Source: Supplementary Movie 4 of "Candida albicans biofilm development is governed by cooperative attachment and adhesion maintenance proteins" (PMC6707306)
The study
The authors pass medium over a surface in a flow chamber and film the fungus Candida albicans in real time, comparing wild type with knockout strains to test what putative adhesins and regulators do in attachment, detachment and biofilm growth.

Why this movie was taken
It is the record for the Δhwp2 strain, which lacks Hwp2, a cell-wall protein previously linked to adhesion or aggregation. It is one of a set of strain movies, with wild type filmed separately. Single panel, transmitted-light dark field: cells look bright on black; there is no fluorescent marker. Flow runs right to left (shear 0.8 dynes/cm²). For the first 2 h the medium carries cells (1×10⁶ per ml) and recirculates; from 2 h it is cell-free. The slide is at 23 °C, the cell flask at 37 °C. Images are 2 min apart until 2 h, then 15 min apart. The red clock gives hours; usable frames run from 0.77 to 17.75 h. Scale bar 50 µm.

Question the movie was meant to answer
How do cells lacking Hwp2 attach, stay or leave, and grow on the surface under flow?

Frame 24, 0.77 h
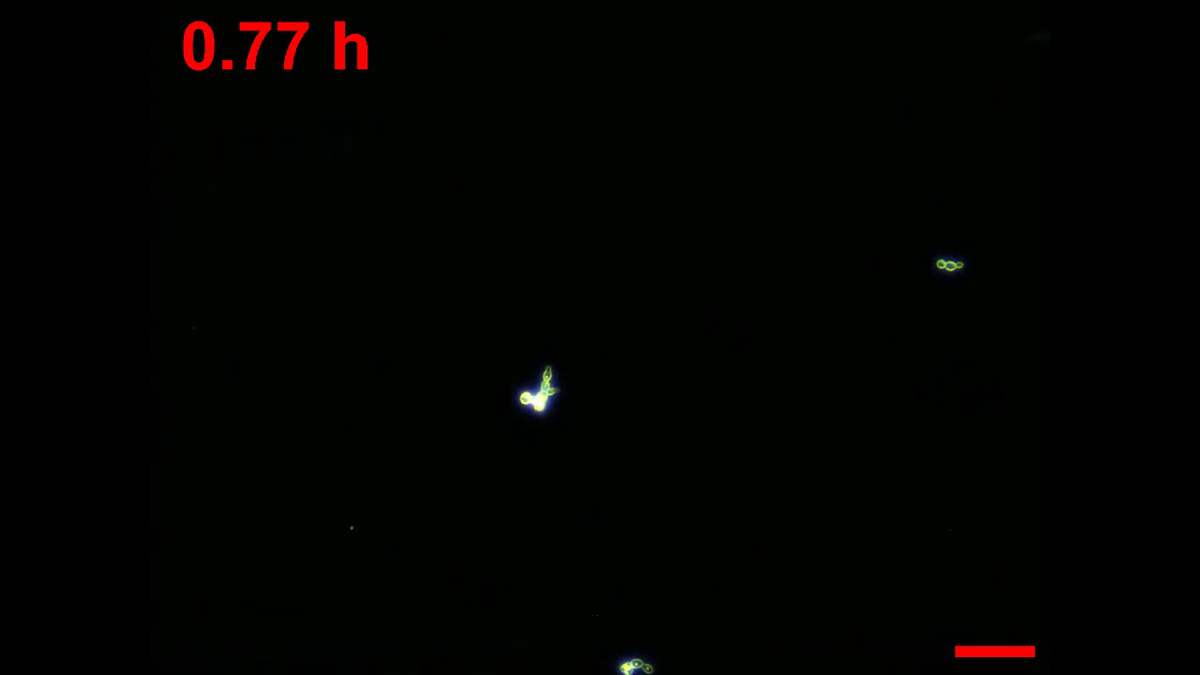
Candida albicans lacking Hwp2 is in its seeding phase: recirculating medium delivers suspended cells, and only a few groups have stayed on the surface. C. albicans switches between budding yeast and filaments. In other work, hyphal walls carry GPI-anchored adhesins such as Als3 and Hwp1, and Hwp2, from the Hwp1 family, contributes to adhesion and biofilm formation (PMC3857780). The movie asks whether cells without it can land, resist shear, and build a biofilm once the cell supply stops at 2 h.

Capture is rare but real, and the groups land already joined. A first chain settles by 0.27 h and is lost by 0.37 h. A lower group lands by 0.33 h, and a chain of three rounded cells, each about 5–7 µm and probably a mother with buds, by 0.40 h; both still hold. The central group lands whole between 0.73 and 0.77 h, far too fast for growth. It combines rounded cells with a line of elongated ones pinched at their junctions, more like elongated yeast or pseudohyphae than true hyphae, probably shaped in the 37 °C flask. Its brightest part probably reflects stacked cells scattering more light.

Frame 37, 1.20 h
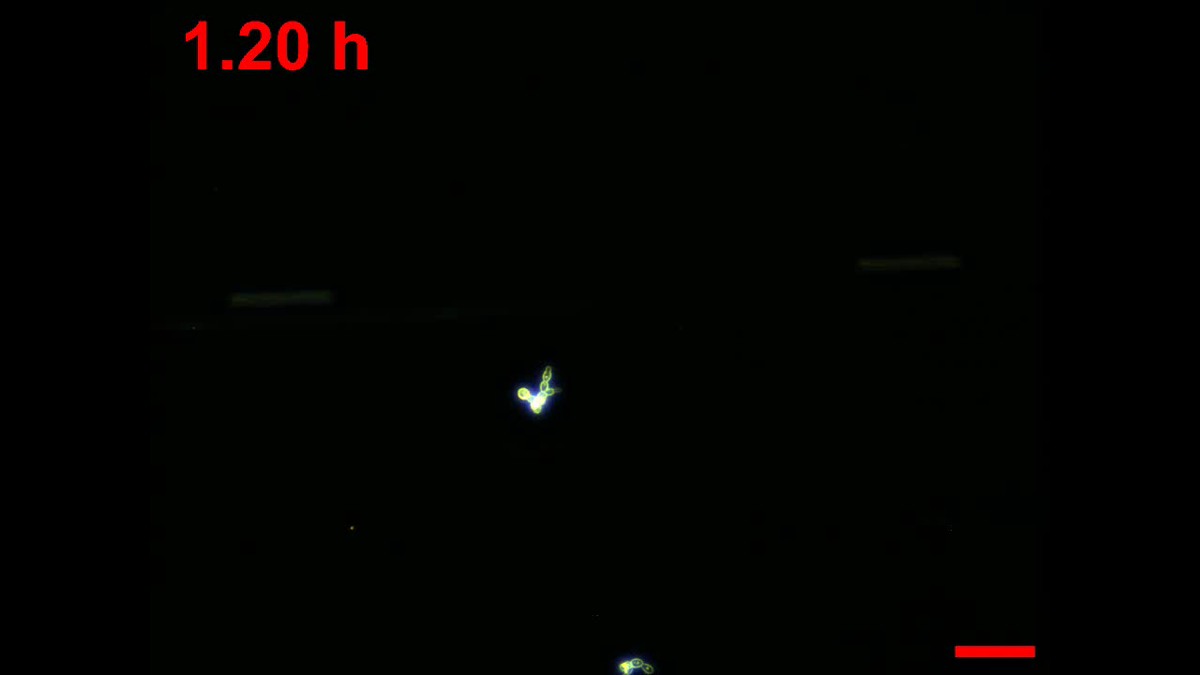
Attachment of the Hwp2-lacking cells is sparse and partly reversible: the three-cell chain, in place since 0.40 h, holds until 0.87 h but is gone by 0.90 h, with no remnant, so it left as a unit. Its hold on the surface probably failed under shear before its cell–cell junctions did; a knock from a passing cell is also possible. The central group also catches at least one extra rounded cell at 0.80 h and loses it by 0.83 h, a cell–cell contact lasting about two minutes.

Supply is not what limits colonisation. Suspended cells or small clumps keep passing, drawn into faint streaks along the flow by their motion during exposure, yet no newcomer stays. In the wild-type film, under the same nominal cell supply, about 57 groups are attached at 1.20 h, against two here. Many passing cells are probably above the surface, out of contact, but that should apply to both strains, so weak capture by the mutant is the likelier reason.

The central and lower groups persist. In the central group, the rounded cells have shifted by a few micrometres while the elongated cells stay put, suggesting growth or pivoting about a firm anchor.

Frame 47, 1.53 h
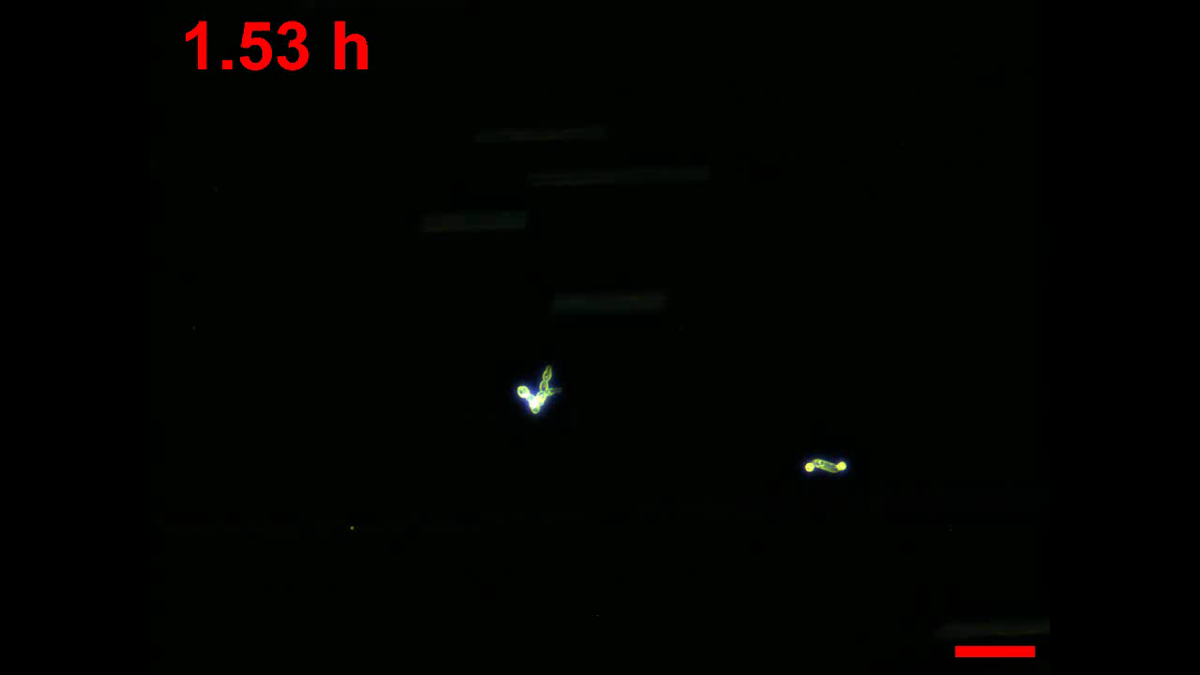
The Hwp2-lacking cells are exchanging on the surface rather than accumulating: one group lands, another leaves, and the count in view ends at two. Between 1.43 and 1.47 h a group about 25 µm long, elongated in the middle with rounded cells at both ends, settles upstream of the central group. Two minutes is too short to grow this, so it arrived already joined, which shows that the mutant can still capture from flow. It holds its place to 1.53 h, too briefly to call the attachment firm.

The lower group gains and then loses everything. At 1.50 h it carries a large added mass, with an elongated cell standing off it, so another clump has evidently caught on it; by 1.53 h old and new cells are gone together. It had held for about 1.2 h. The arrival probably dislodged it, by impact or by added drag on the same few contacts, although only its part inside the field can be judged. Here a cell–cell contact outlasted the hold on the surface.

The central group stays anchored with no clear elongation or further shift. Any growth is below what can be resolved here, probably because little time has passed and the slide is at 23 °C.

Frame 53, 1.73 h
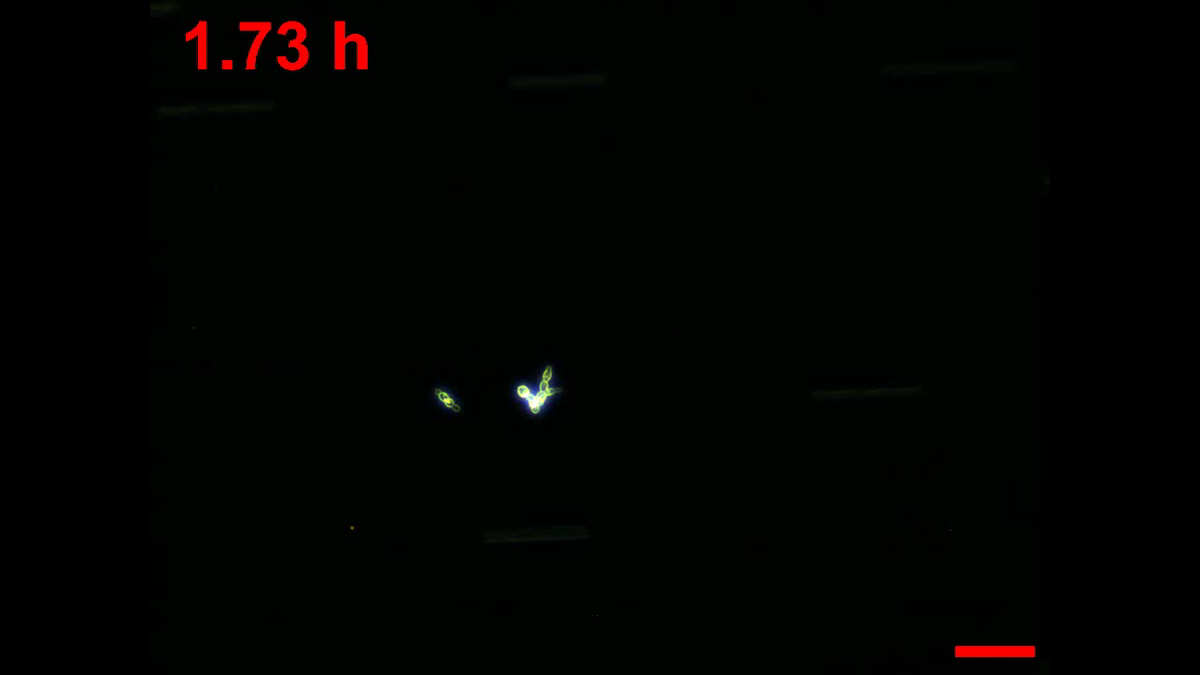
The Hwp2-lacking cells continue to turn over, with one capture and one loss leaving two groups in view again. Between 1.60 and 1.63 h a short chain, about 20 µm long and made of about four joined cells, settles roughly 50 µm downstream of the central group, swings slightly over the next few minutes and holds to 1.73 h. It did not visibly break off the central group, which is unchanged, so it probably came from the flow already joined.

The group that landed upstream at about 1.47 h stays fixed through 1.70 h and is gone by 1.73 h, leaving nothing behind. It neither crept nor swung beforehand, at least at 2 min sampling, which suggests that a few contacts carried the load and then failed abruptly; a collision could also have freed it. Because the newcomer was already in place, it is not that group resettled. Weak anchoring would fit Hwp2 loss, but only the wild type can show whether this turnover is unusual.

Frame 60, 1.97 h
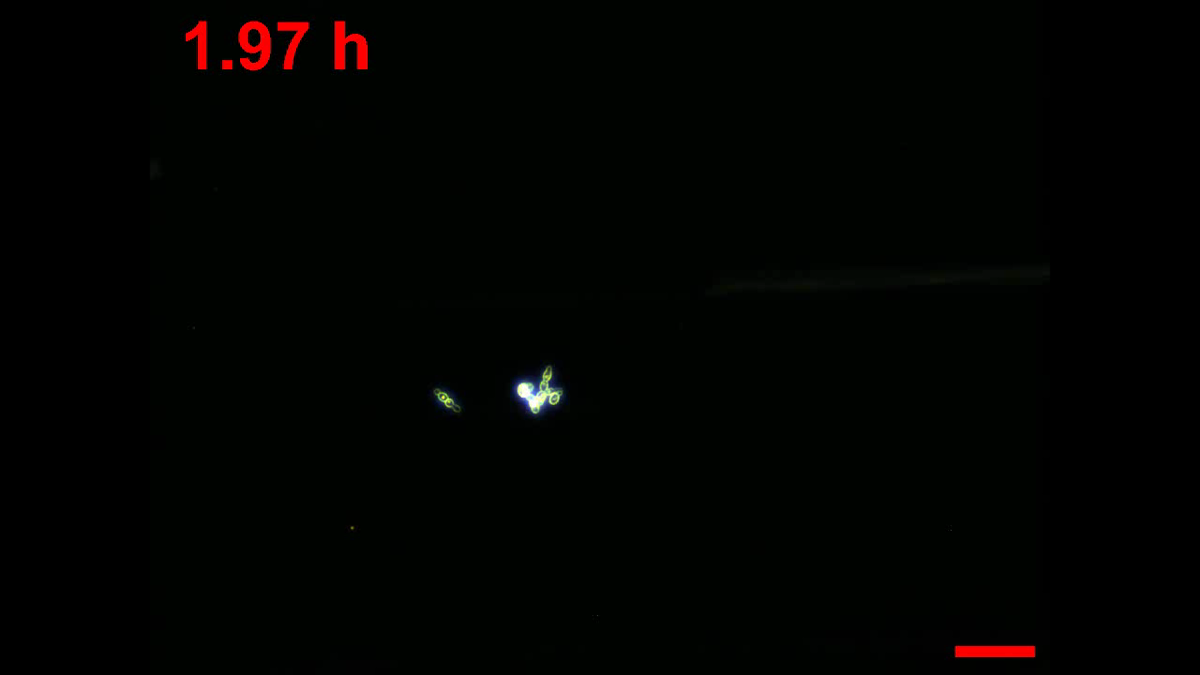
The Hwp2-lacking cells are now probably adding to an existing group rather than to bare surface. The central group holds its form through 1.90 h. By 1.93 h its downstream rounded end scatters more light and looks larger, and by 1.97 h a distinct rounded cell, about 6–8 µm across, sits on its upstream side by the faint process that was already there. Budding cannot make a full-sized cell in two minutes, so capture from the flow is likeliest, though a cell already in the group could have swung into view. If they are captures, some cell–cell adhesion persists without Hwp2, perhaps through other wall adhesins. An anchored group also projects into the stream and slows fluid around it, making contact easier.

The downstream chain stays put and unchanged, about 20 min after landing. With cell delivery about to stop, only these two groups hold the field, so later increase here should depend mainly on growth and retention.

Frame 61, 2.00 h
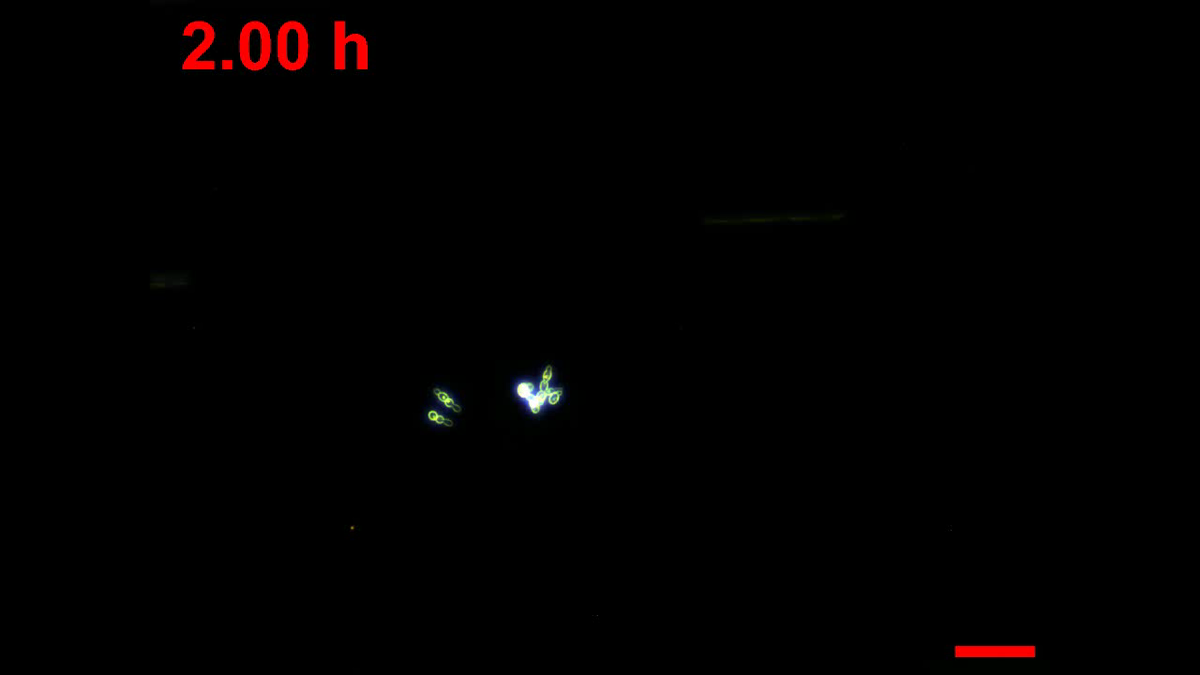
The Hwp2-lacking cells gain one more attached group just as cell delivery is due to end. Within two minutes a chain about 15–17 µm long, with two rounded cells at its downstream end and a fainter elongated one upstream, settles beside the downstream chain. Neither that chain nor the central group has visibly lost cells, and budding is far too slow, so it most likely came from the flow already joined. A gap of a few micrometres separates the two chains, suggesting that the newcomer holds the surface rather than its neighbour. Slower fluid behind the central group may have helped, or the pairing may be chance.

The older four-cell chain shows no resolvable growth. The rounded cell added to the central group is still there, supporting a hold beyond brief contact. Suspended cells still pass, so the medium is not yet cell-free; retention of these three groups comes next.

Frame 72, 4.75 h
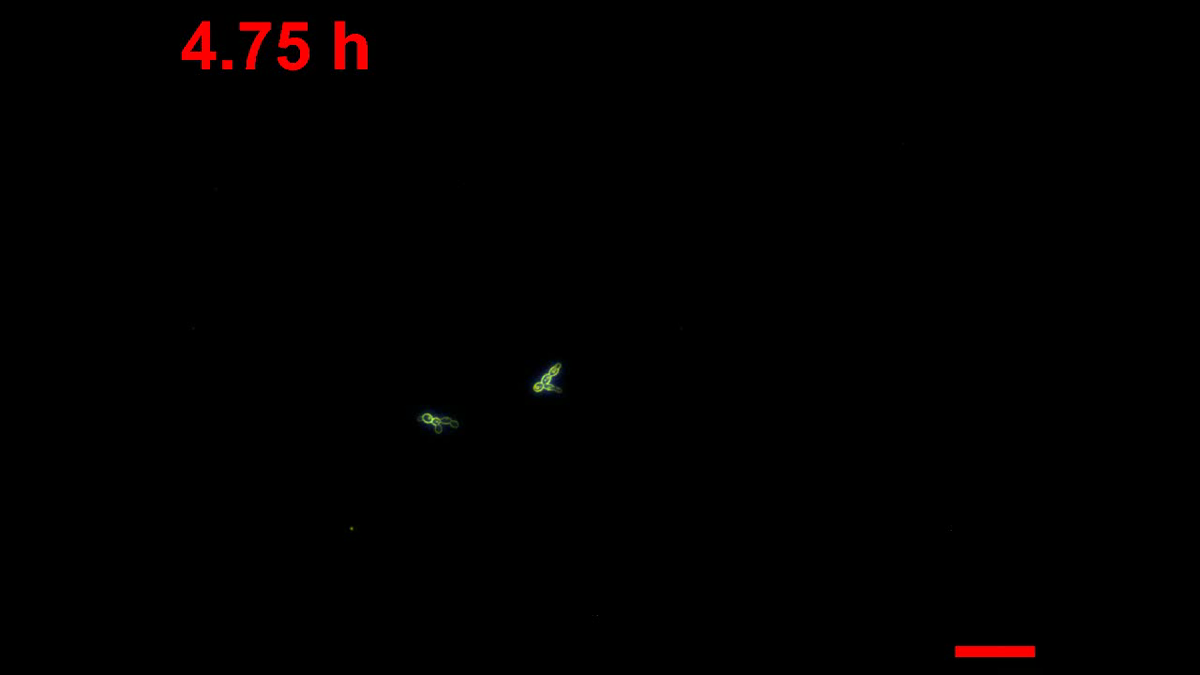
With the cell supply ended, the Hwp2-lacking cells first hold and bud, then lose much of their mass by detachment. No suspended cells are seen passing, as expected of cell-free medium. The two downstream chains draw closer by 3.00 h and form one compact cluster by 3.50 h, as the older chain pivots and new buds appear on both; the pair's outlined area rises by about 30% between 2.00 and 4.25 h. Loss of Hwp2 therefore does not stop surface growth at 23 °C. Their touching shows contact, not necessarily adhesion.

Between 4.25 and 4.50 h the older chain leaves whole, and in the same interval the central group drops the cells it gained near 1.95 h. The coincidence suggests a shared disturbance, such as a flow pulse or passing clump, though chance is possible. The remaining newcomer is a branched chain about 20 µm long that keeps budding.

By 4.75 h the central group also sheds its older, strongly scattering rounded cells, while its elongated chain and side branch stay and tilt. This supports my reading of stacked cells around a firmer elongated anchor: the most recently added cells went first, at cell–cell contacts. Loss outpaces growth here; only wild type can show whether that is unusual.

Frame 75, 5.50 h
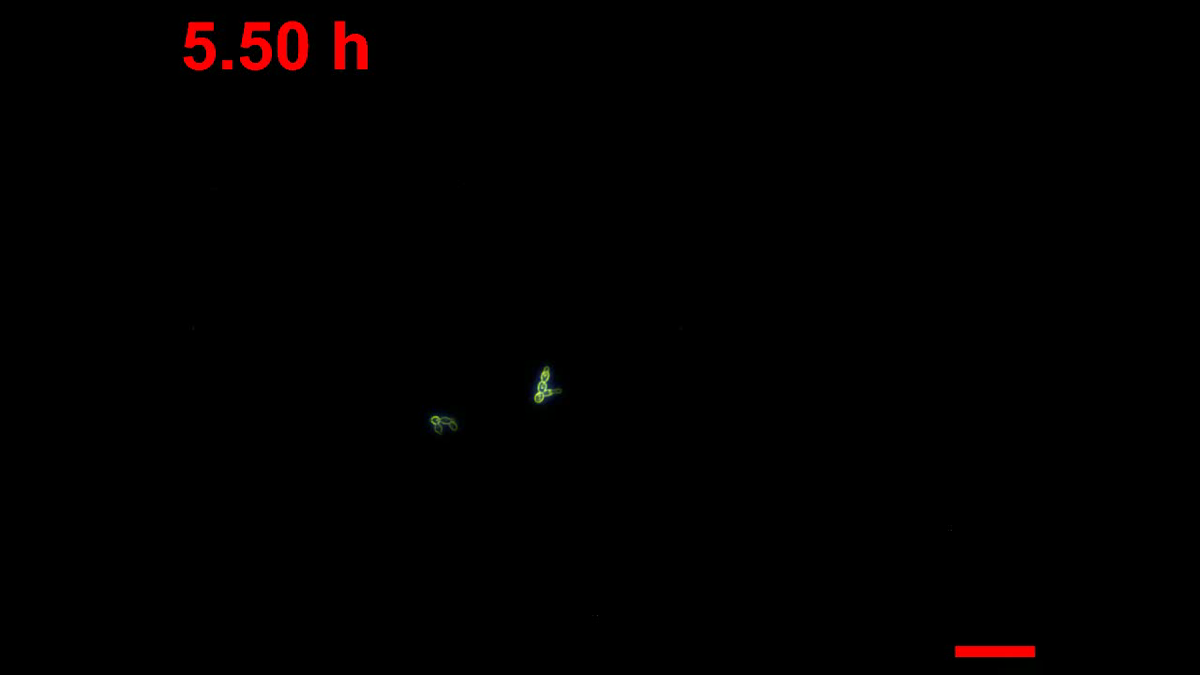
The Hwp2-lacking cells keep losing mass as small units faster than they add it. After little change in hold to 5.00 h, a branched chain of about three cells is resting upstream of the central group at 5.25 h; it is gone by 5.50 h. With cell-free medium flowing, it probably detached upstream and caught here briefly, so capture can still happen, but its hold lasted under 30 min.

The downstream cluster buds until 5.25 h: a small daughter enlarges on the large rounded cell at its downstream end. By 5.50 h that mother and its new bud are gone together, shrinking the cluster from about 25 to 17 µm. The junction between the mother and the rest failed while the remainder held. Separation after septum breakdown is as plausible as weak adhesion.

The central group rotates about 25° by 5.25 h as a unit, then stops. The upstream tip of its side branch barely moves, so that tip is probably the anchor, with the rest trailing. It shows no clear elongation, so the growth seen is confined to the cluster and does not offset loss.

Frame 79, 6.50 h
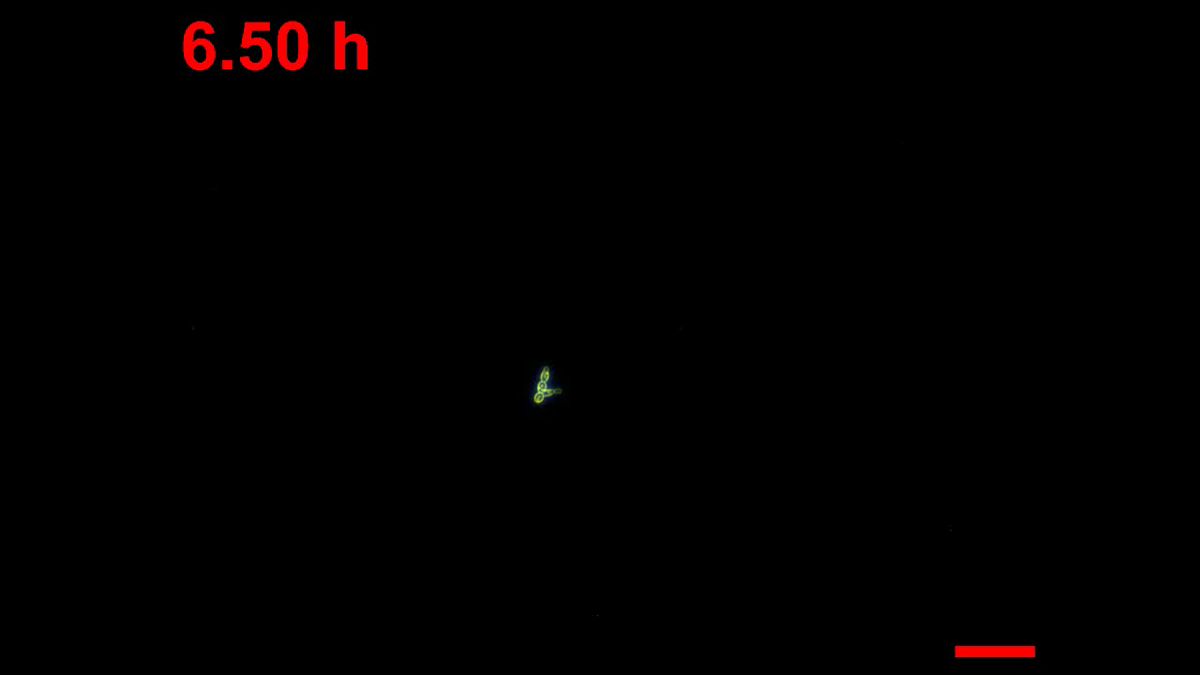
The Hwp2-lacking cells lose their downstream cluster completely, leaving the central group as the only attached cells in this field 4.5 h after delivery was due to end. The cluster was growing until it left: new buds appear on several of its cells between 5.50 and 6.25 h and its outlined area rises by about 20%. By 6.50 h it is gone with no remnant. Dividing cells can therefore still lose their hold, and here the surface contact probably failed before the cell–cell junctions, unlike the partial loss by 5.50 h. Growing drag is a poor explanation by itself, since even with its new buds the cluster was smaller than before that loss; the cell shed then may have carried part of the anchorage, or the remaining contacts may have weakened with time.

The central group keeps its three-cell chain, side branch and angle, so its rotation has not resumed and its anchor is firm for now. Unlike the cluster, it shows no bud enlargement or elongation over this hour, so temperature alone does not explain its lack of growth.

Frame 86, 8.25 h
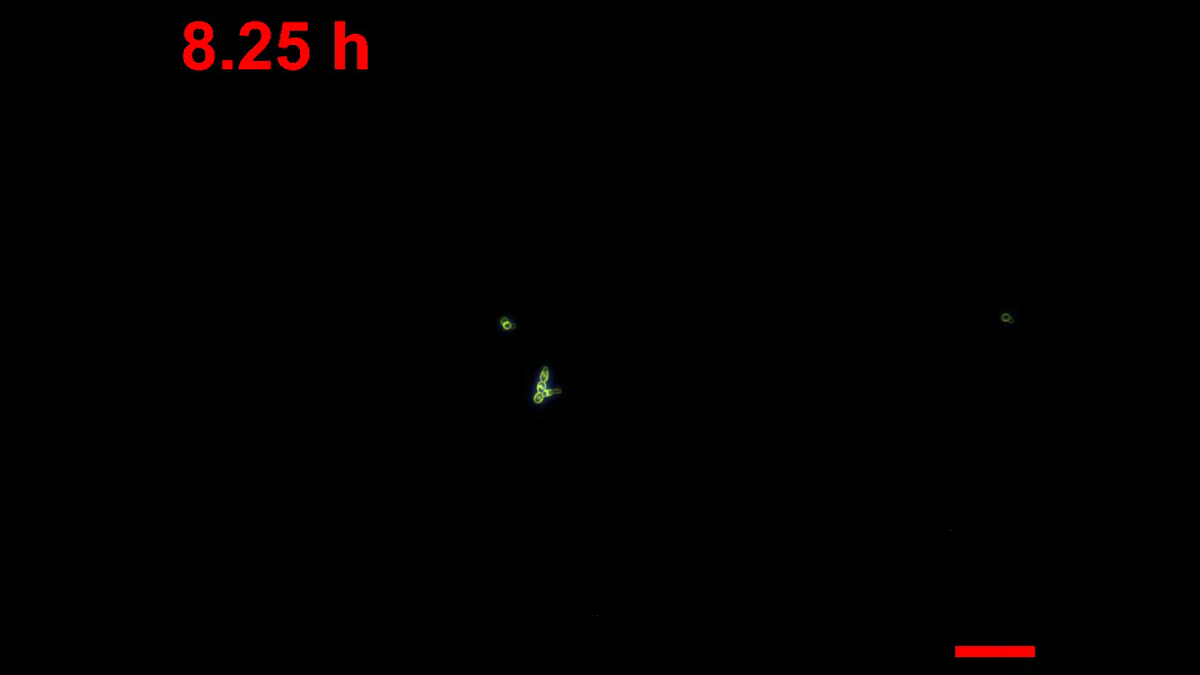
The Hwp2-lacking cells recolonise the field in a small way: two yeast-like units settle on bare surface between 8.00 and 8.25 h, after more than an hour with only the central group present. One, about 9 µm across, is a rounded cell with smaller lobes, probably buds, and lies downstream and to one side of the central group. The other, about 7 µm, looks like a cell with a small bud, far upstream. Growth cannot make these from nothing in 15 min, and the central group has not lost matching cells. With cell-free medium flowing, they were probably shed upstream, perhaps in one burst since both appear in the same interval. Both are sharp rather than streaked, so they were held or nearly still during exposure; one frame cannot show lasting attachment.

The central group keeps its anchor and angle. Its outline has stayed the same size, within a few per cent, since 5.50 h, so the stronger scatter near its side branch comes from inside existing cells rather than from a new bud.

